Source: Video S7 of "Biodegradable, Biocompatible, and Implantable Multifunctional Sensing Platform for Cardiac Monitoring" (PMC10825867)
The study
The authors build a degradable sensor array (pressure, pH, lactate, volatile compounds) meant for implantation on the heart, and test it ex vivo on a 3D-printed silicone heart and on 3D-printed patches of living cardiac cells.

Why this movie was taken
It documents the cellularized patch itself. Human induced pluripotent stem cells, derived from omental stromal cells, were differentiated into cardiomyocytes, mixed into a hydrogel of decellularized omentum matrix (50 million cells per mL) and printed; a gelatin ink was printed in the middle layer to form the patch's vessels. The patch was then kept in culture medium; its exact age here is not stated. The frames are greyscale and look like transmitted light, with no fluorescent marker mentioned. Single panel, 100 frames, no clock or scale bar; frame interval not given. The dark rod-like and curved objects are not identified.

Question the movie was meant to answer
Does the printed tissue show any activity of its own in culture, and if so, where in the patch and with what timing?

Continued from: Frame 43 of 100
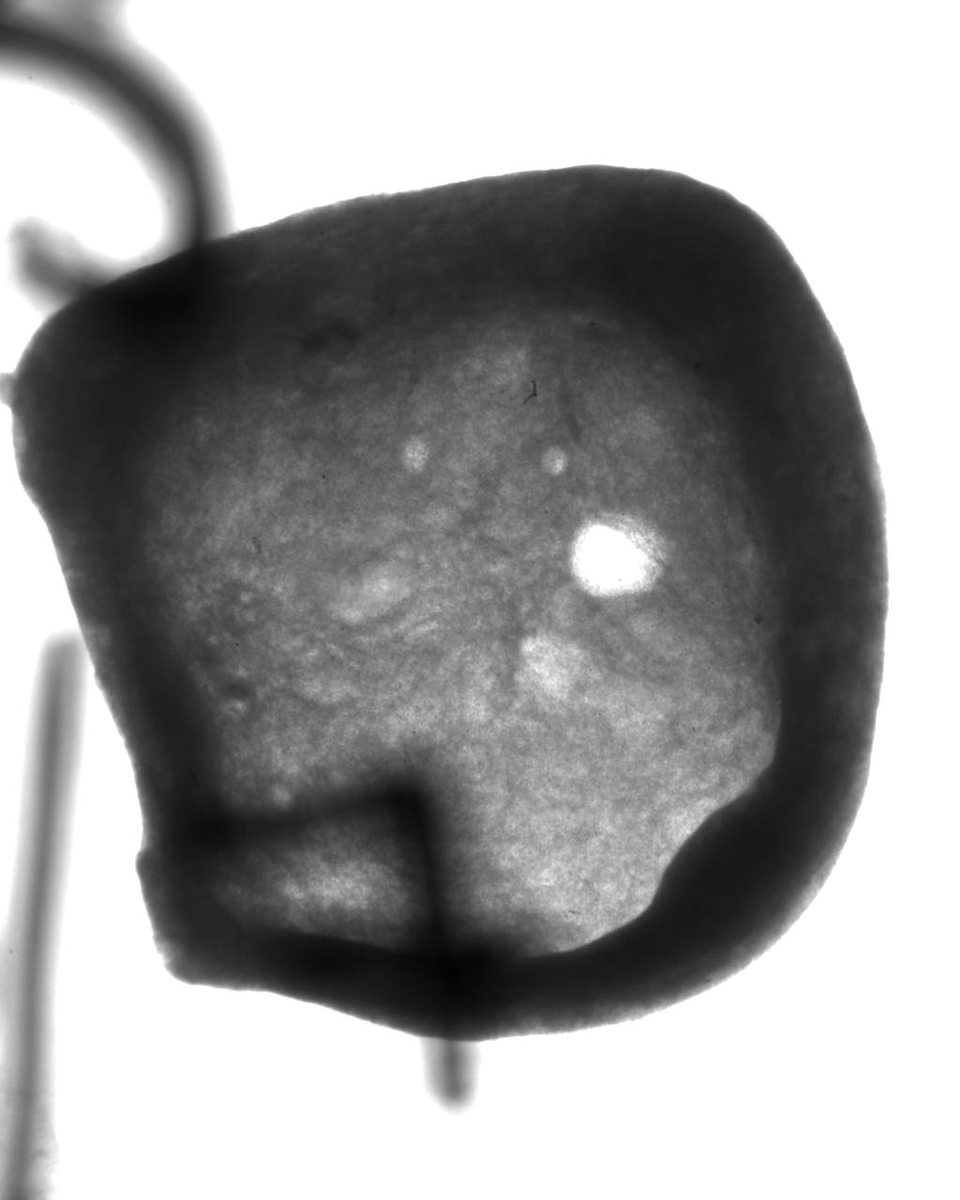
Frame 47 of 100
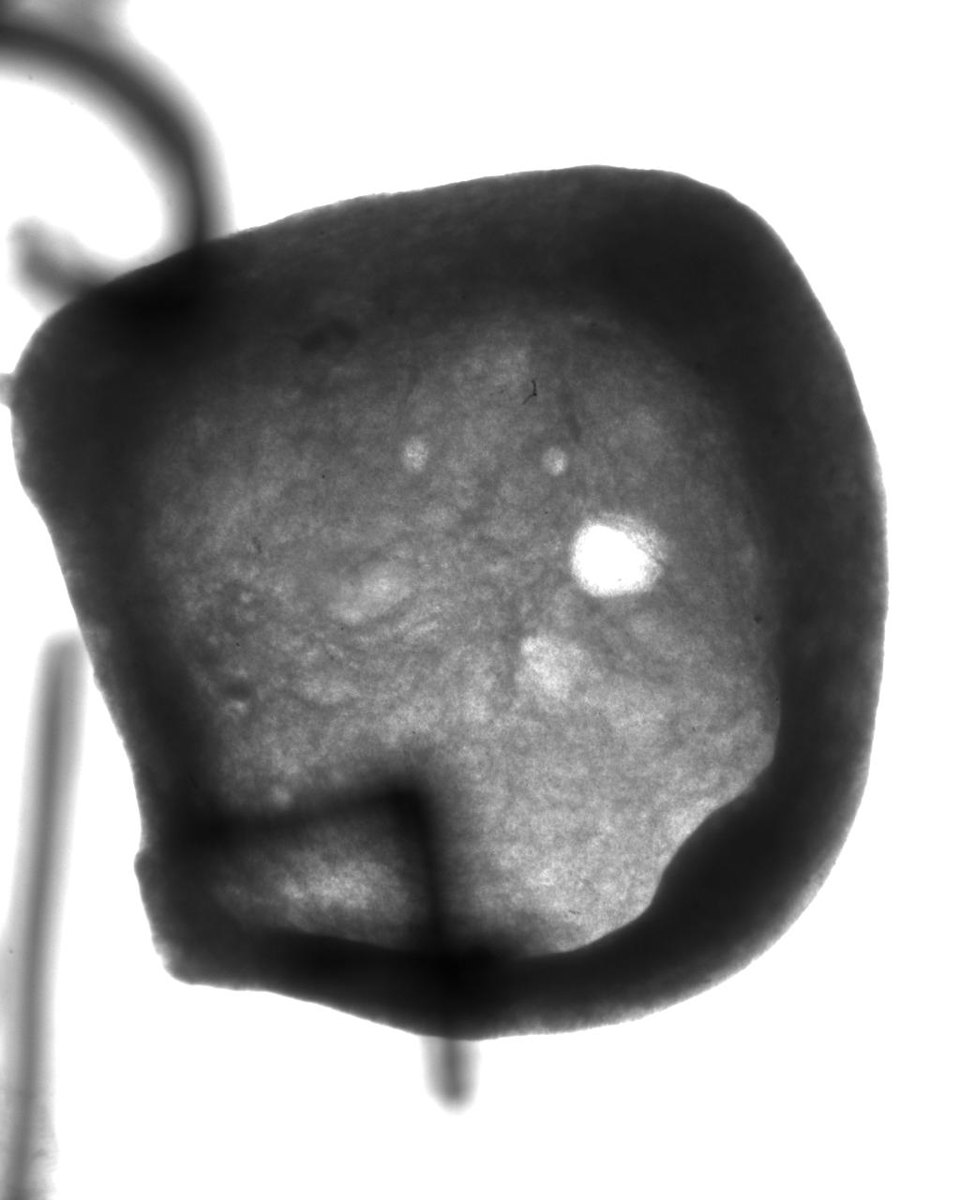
The rim's corner by the angled rod is beating clearly here, swinging outward by about 0.2% of the patch's width between frames 43 and 47. The bulge instead completes its inward stroke at frame 46, so the two sites still move out of step in the same fixed order. The thin tissue in the window beside the rod moves much less than the corner, probably because the thick rim carries most of the contractile cells or the rod restrains the sheet.

The round gap is narrowest at about frame 45 and starts to reopen by frame 47. That is some 15 frames after its last closure, again longer than the rim's interval, and it now nearly coincides with the bulge's inward extreme. The centre has been slipping later against the rim from beat to beat, which fits either a slower pacemaker of its own or a growing conduction delay.

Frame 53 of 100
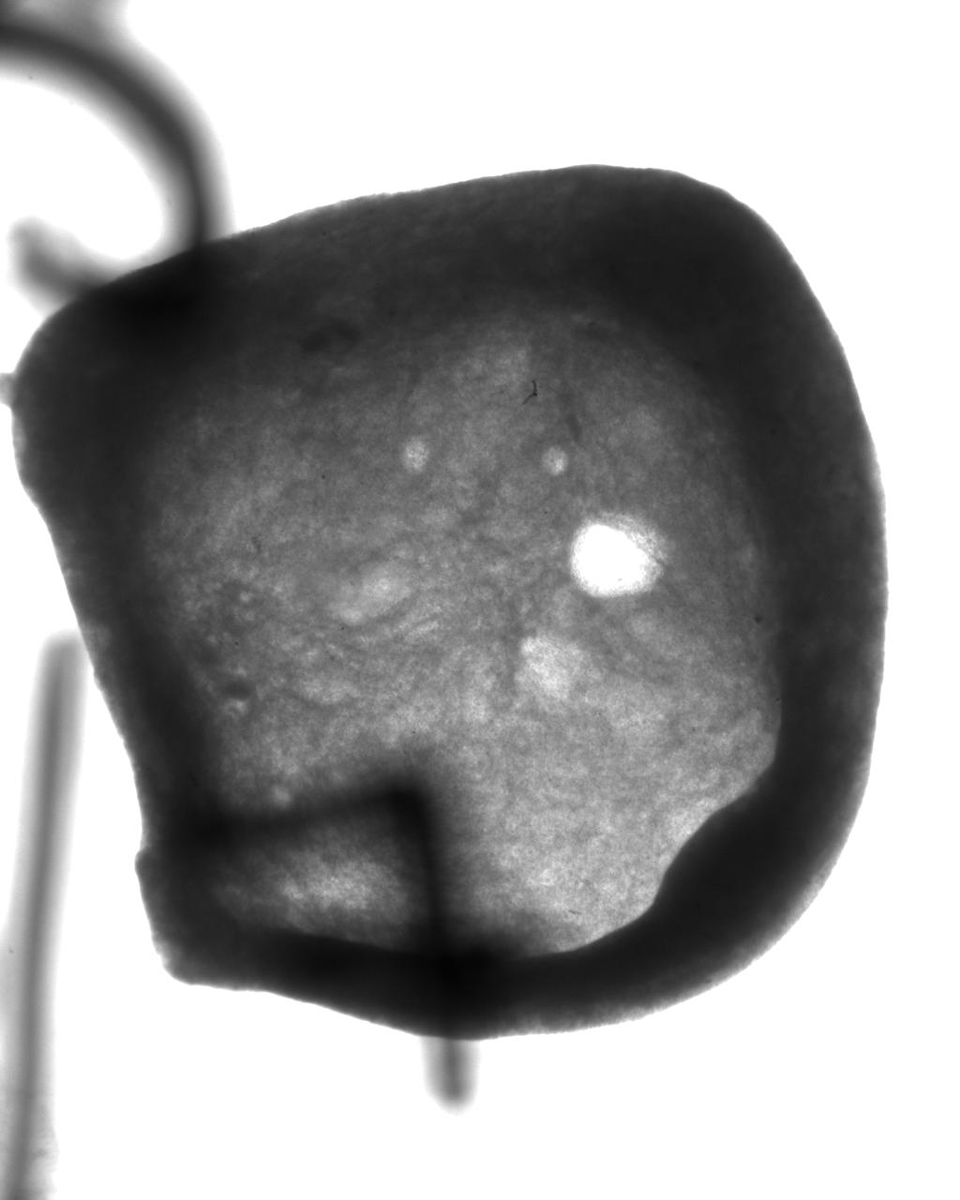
The rim returns through its beat and the central sheet relaxes. The bulge moves back away from the sheet and reaches its outward extreme at frame 53, again 13 to 14 frames after the last. The corner by the angled rod peaks outward at about frame 48 to 49 and then draws in, some 4 to 5 frames ahead of the bulge, which is the same lead as in earlier cycles.

The round gap reopens by frame 53, nearly to its earlier open size, completing the sheet's third contraction. The fixed lead around the rim makes independent twitching islands less likely, since separate pacemakers would drift against one another. The simplest reading is that excitation passes through the rim from cell to cell in a repeated order, although a stiff, bending ring can also spread movement mechanically.

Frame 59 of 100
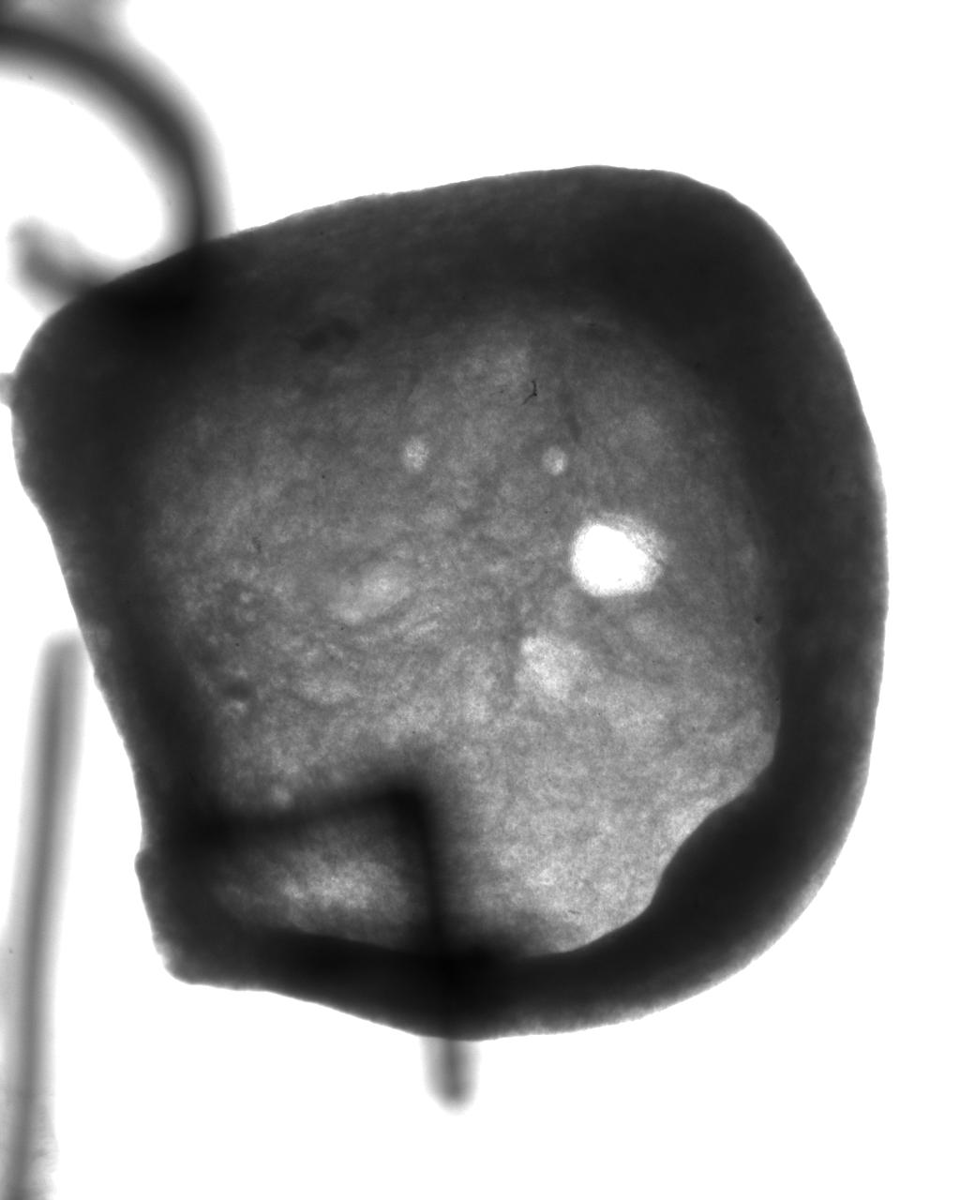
The rim begins another inward stroke at the bulge, and the central sheet contracts for a fourth time, more weakly. The bulge's inner contour and the outer margin beside it both move toward the sheet, reaching their extreme near frame 59. The corner by the angled rod is innermost at about frame 56 and then turns outward.

The round gap narrows to its smallest near frame 58, losing about 1.6% of its area compared with 3% at the first closure. Successive closures have become shallower while the rim's swing has stayed much the same. Fewer cells in the sheet may be firing, or each may release less calcium, as happens when excitation arrives before a cell has recovered. Loss of tension passed on from the rim is less likely, because the rim has not weakened.

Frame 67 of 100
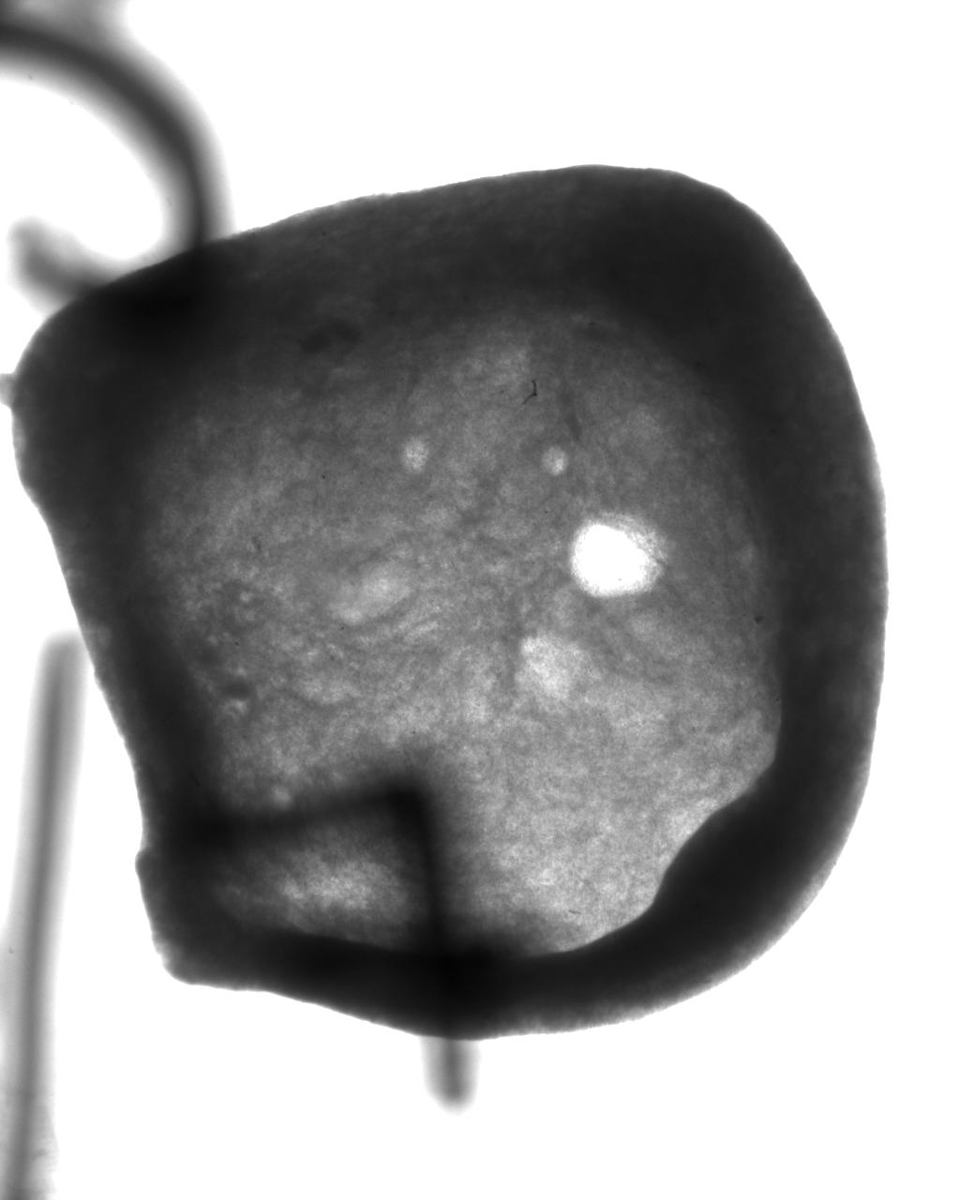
The rim completes another beat and the central sheet goes back to rest. The bulge moves out from the sheet to its extreme at frame 66 and is just turning at frame 67, while the corner by the angled rod peaked outward near frame 62. The regular interval of 13 to 14 frames therefore holds two-thirds of the way through the recording.

The round gap reopens by about frame 64 and then keeps its size. Its open area is slightly smaller than at the start, by under 1%, which may be slow settling of the gel or a little tension left between contractions. The pale spot below the gap moves hardly at all, so the middle of the sheet is only weakly coupled to the rim's movement even though its own free edge contracts.

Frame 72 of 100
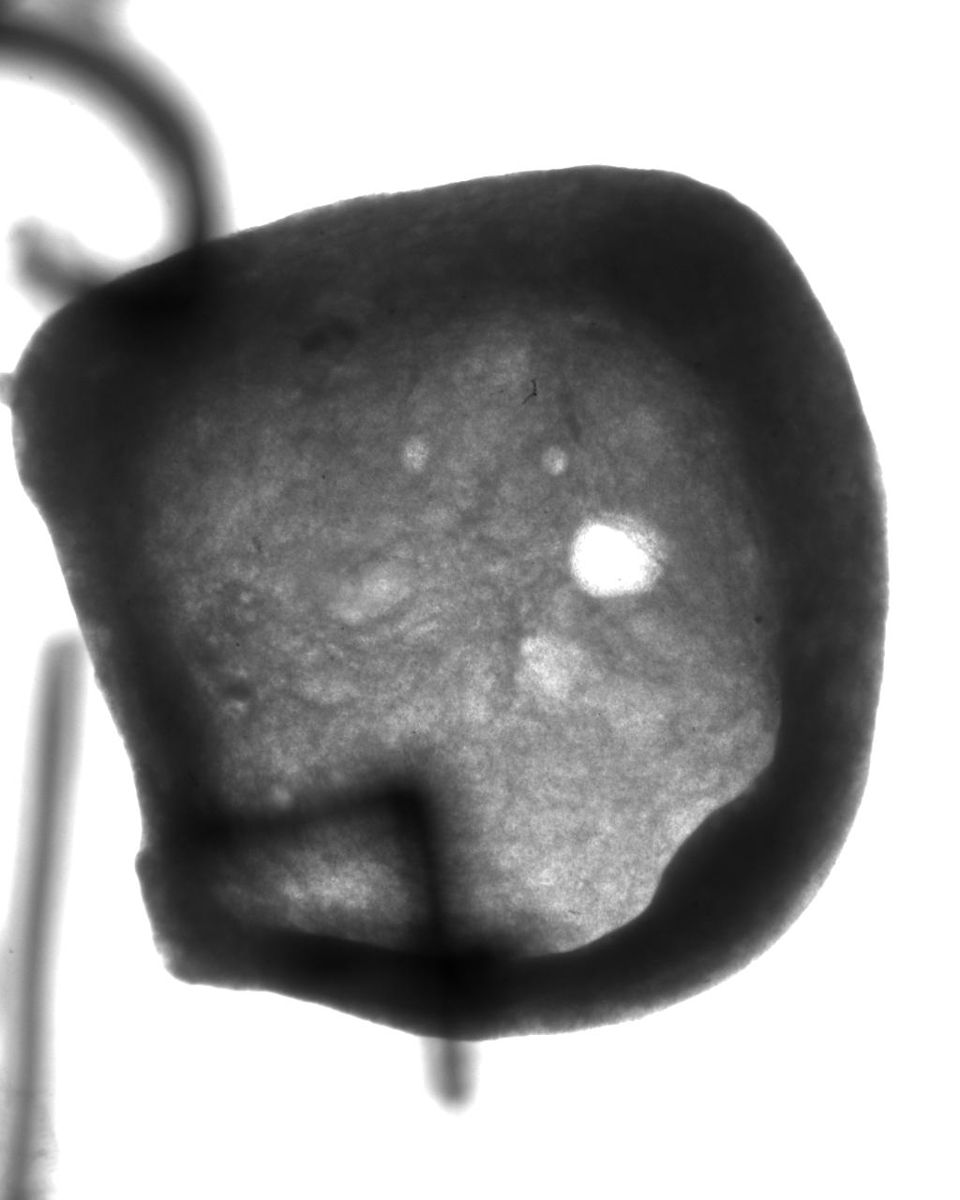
The rim beats on time but the central sheet has not yet answered it. The bulge moves in toward the sheet by about 0.2% of the patch's width and reaches its extreme at frame 72 to 73. The corner by the angled rod was innermost near frame 69 to 70 and is already swinging out, so the order around the rim is unchanged.

The round gap stays open throughout. At the previous two bulge strokes it was closing, or nearly closed, at this point, so its stillness is informative: the gap does not narrow simply because the rim moves. The closures seen earlier therefore probably came from muscle in the sheet. Those cells may be late on this cycle, or may have missed it, as poorly coupled cells do when the excitation reaching them is too weak or comes too soon.

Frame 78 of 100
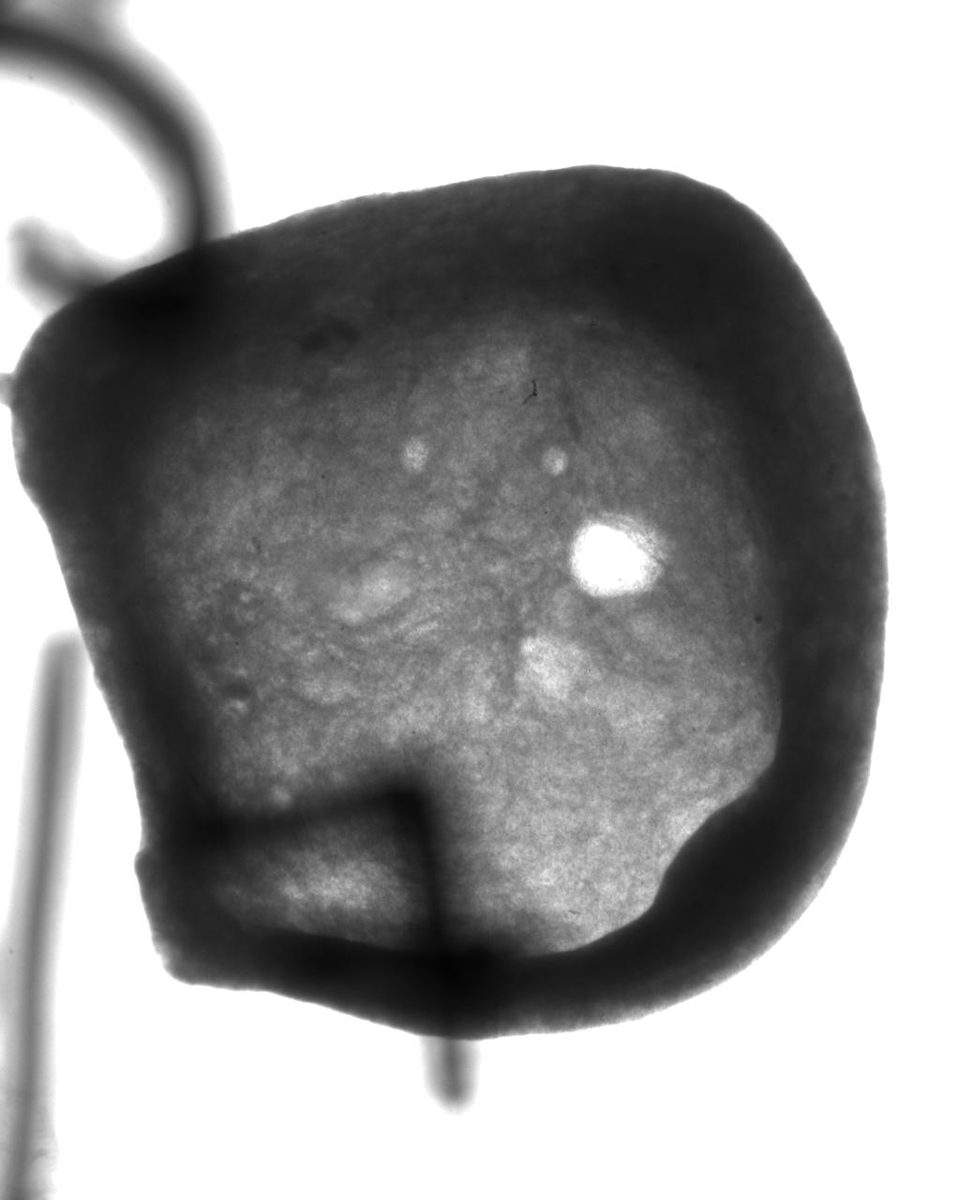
The rim finishes another beat, and the central sheet has now skipped one. The bulge swings back out from the sheet by frame 78, and the corner by the angled rod peaks outward near frame 75 to 76 and turns in. Both keep the interval of 13 to 14 frames.

The round gap stays open through the whole stretch, some 20 frames after its last closure, although earlier closures came 13 to 17 frames apart. The sheet had contracted later against the rim over successive beats and also more weakly before this miss. In hearts, a delay that grows until one beat is dropped is typical of failing conduction between two regions (Wenckebach block). A similar weak link between rim and sheet is a fair guess here, but a slow, irregular pacemaker in the sheet would also do, and the movie reports neither voltage nor calcium.

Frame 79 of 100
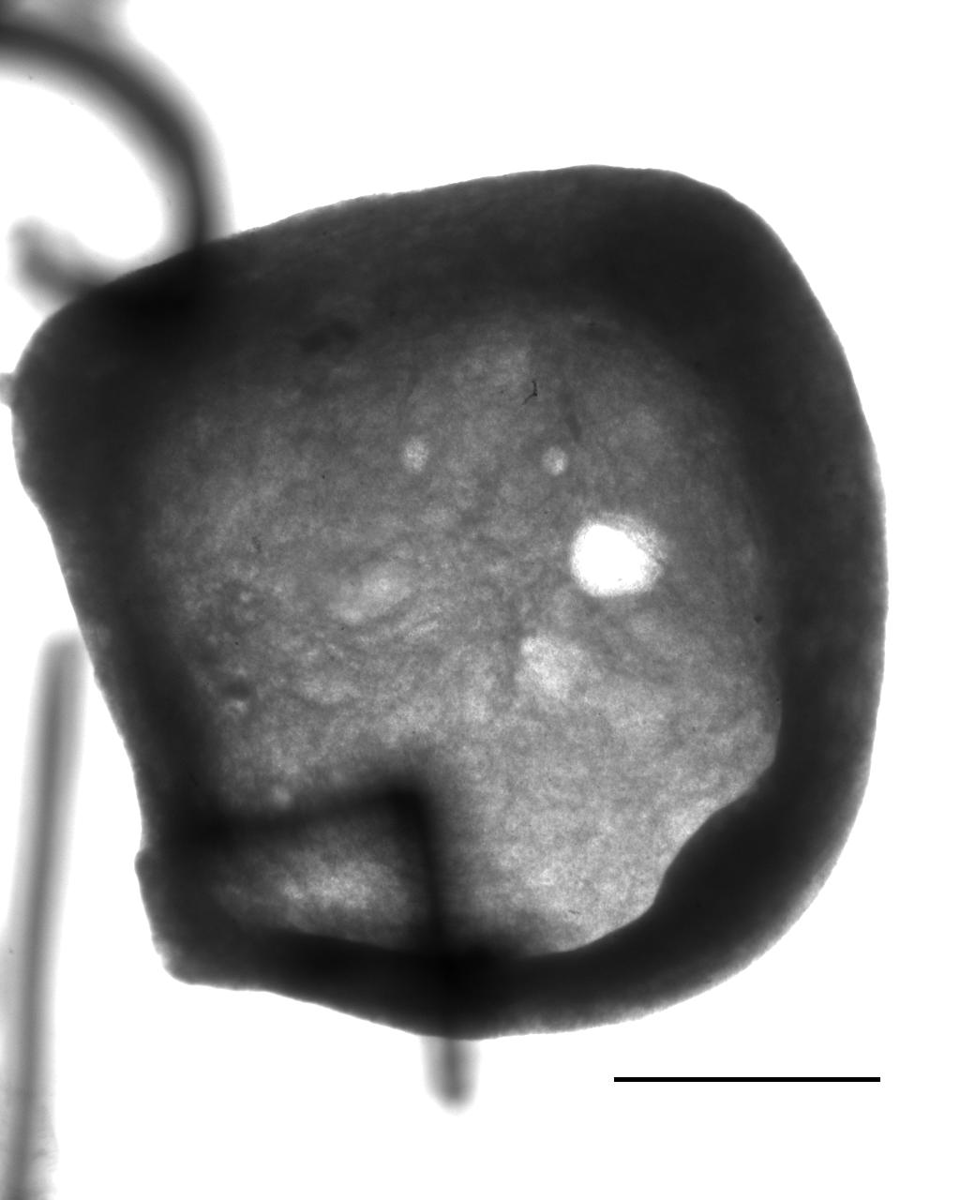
The rim is close to a turning point, so little seems to happen between these two frames. The bulge is near its outward extreme and shifts by only a small part of its swing, while the corner by the angled rod continues inward from its own peak a few frames ago. The round gap may have begun to narrow, but a change this small over one frame is only a hint.

A scale bar of unlabelled length appears in this frame. The rim carries straight on through it with no jump in position or phase, so it is best taken as an annotation and not as a join between clips, and the rhythm can be read across it.

